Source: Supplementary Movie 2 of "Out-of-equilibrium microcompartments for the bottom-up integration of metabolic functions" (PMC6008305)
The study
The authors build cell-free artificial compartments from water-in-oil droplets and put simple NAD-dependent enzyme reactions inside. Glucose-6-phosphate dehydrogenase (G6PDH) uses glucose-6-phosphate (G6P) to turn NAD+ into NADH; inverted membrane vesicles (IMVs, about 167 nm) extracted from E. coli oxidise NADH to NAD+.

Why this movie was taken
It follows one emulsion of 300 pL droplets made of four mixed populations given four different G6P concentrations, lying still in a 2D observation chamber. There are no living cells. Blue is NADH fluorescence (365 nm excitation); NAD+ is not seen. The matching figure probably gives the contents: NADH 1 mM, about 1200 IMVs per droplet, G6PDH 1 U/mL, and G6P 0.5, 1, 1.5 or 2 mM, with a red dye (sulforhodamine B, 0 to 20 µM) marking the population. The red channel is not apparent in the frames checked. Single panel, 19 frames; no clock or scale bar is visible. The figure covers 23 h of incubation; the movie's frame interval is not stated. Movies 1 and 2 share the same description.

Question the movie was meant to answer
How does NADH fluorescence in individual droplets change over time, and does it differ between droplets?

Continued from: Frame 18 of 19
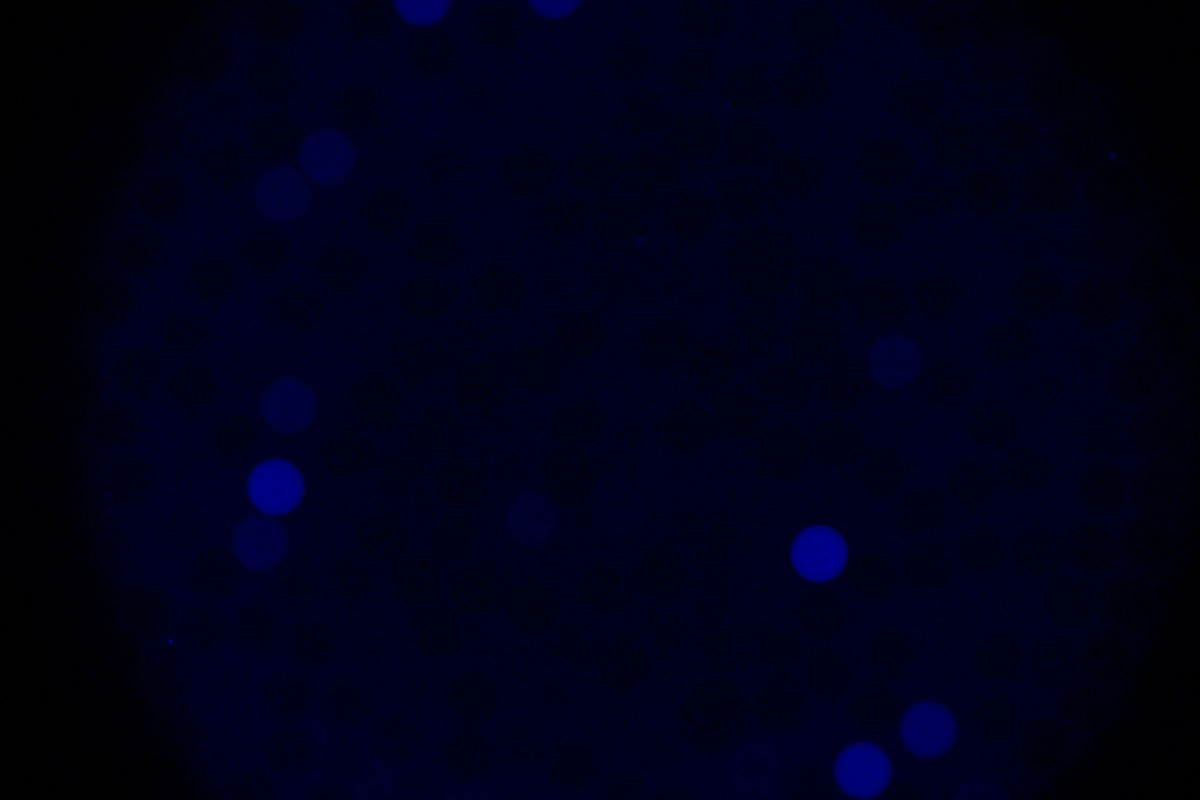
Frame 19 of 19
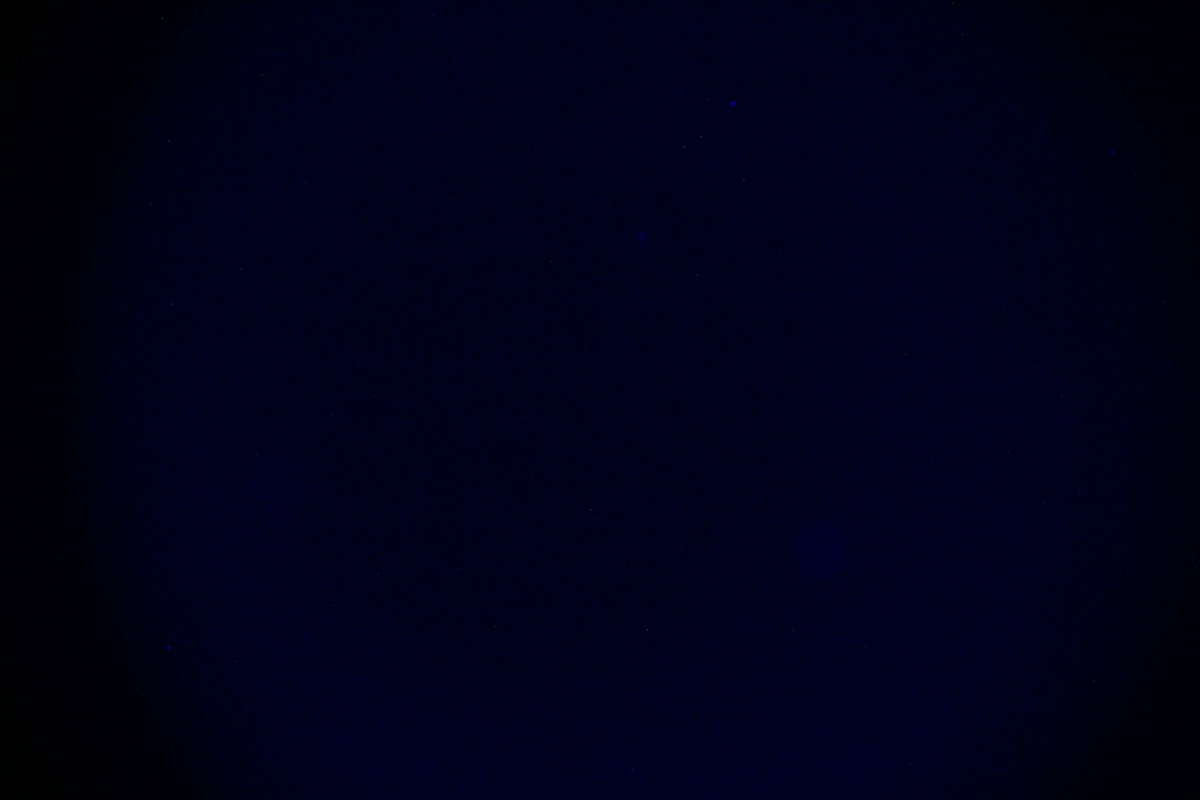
The last reactors have now run down: their IMVs have oxidised almost all the remaining NADH, probably once G6P became too scarce for G6PDH to keep pace. Every droplet bright at the previous frame is nearly lost into the background. The former brightest keeps a barely detectable trace, with weaker hints in one or two other late survivors, so the ranking largely holds to the end. The oil background persists, so this is not simply the lamp going off. Long-spent droplets no longer stand out as darker discs against the oil, so this frame cannot show whether those compartments are still separate.

This ending argues against complete oxygen exhaustion or IMV failure, either of which should have left NADH stranded. Late G6PDH inactivation or slow chemical loss of NADH could still contribute. The size of this drop again suggests a longer frame gap.

Overall, NADH stays high only while fuel offsets oxidation, and individual droplets lose that balance at different times, consistent with G6P dose plus droplet variation. With no visible dye code, this movie alone cannot assign each lifetime to a dose.

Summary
Each droplet is a closed, cell-free reactor: its IMVs oxidise NADH with oxygen, while G6PDH spends G6P to restore it. NADH stays high only while fuel lets G6PDH keep pace. No clock is shown and frame spacing is probably uneven, so frame numbers give order rather than hours.

At frame 1 all droplets are similarly rich in NADH, within about 3%. By frame 4 about a fifth have lost roughly half of it and they are empty by frame 5; a second group, about a third, is down to about 40% by frame 6 and empty by frame 8. These are probably the 0.5 and 1 mM G6P sets. A third group slips to about three-quarters by frame 9 and about half by frame 10. From frame 12 to 16 the groups blur: remaining droplets leave plateau at staggered times, while the best-fuelled stay bright. By frame 17 about a dozen remain visible, and by frame 19 only traces persist. Touching droplets of different NADH keep their contrast, apart from a pair that fused by frame 4; a second pair, already spent, merged by frame 17.

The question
Yes: NADH holds a plateau, then falls, and the timing differs strongly between droplets. This movie answers both parts clearly in qualitative terms. Frame 1 shows the common start, frames 4 and 6 the first two near-synchronous collapses under way, frame 9 the third beginning, frames 12 to 16 the staggered late decline, and frames 17 to 19 the last survivors and near-complete loss.

Why they differ is only partly answered. Discrete early waves fit different G6P doses, but no dye signal identifies the populations, and the late groups overlap. Without known frame times, lifetimes and oxidation rates cannot be measured either.

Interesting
First, the IMVs probably draw oxygen from outside their droplets. Oxidising 1 mM NADH to water needs about 0.5 mM oxygen, twice what air-saturated water holds, and regeneration adds to this. Near-complete drainage by frame 19 therefore suggests supply through the oil; fluorinated oils, if one was used here, are known to hold enough dissolved oxygen for cell culture in droplets [PMC6778136]. I am fairly confident, if the listed concentrations apply; an oxygen-sensing dye and deoxygenated oil would test it.

Second, timing spreads late: the first two groups each pass half signal within about one frame, the later droplets over about seven (frames 10 to 17), even between touching droplets and with no clear trend from centre to rim. Random IMV counts should vary only about 3%, so vesicle clumping, unequal activity or enzyme ageing may contribute. Confidence is moderate, since two doses may be mixed; a single-dose emulsion with labelled IMVs and recorded times would separate these.

Third, the fused droplet held about 70% NADH at frame 4, close to the mean of its parents, and then drained after the first wave but before the second. Merging may simply average fuel, giving the poorer partner a brief extension at the richer one's expense. Confidence is low from one event; triggering fusions between dye-coded droplets of known G6P would test it.

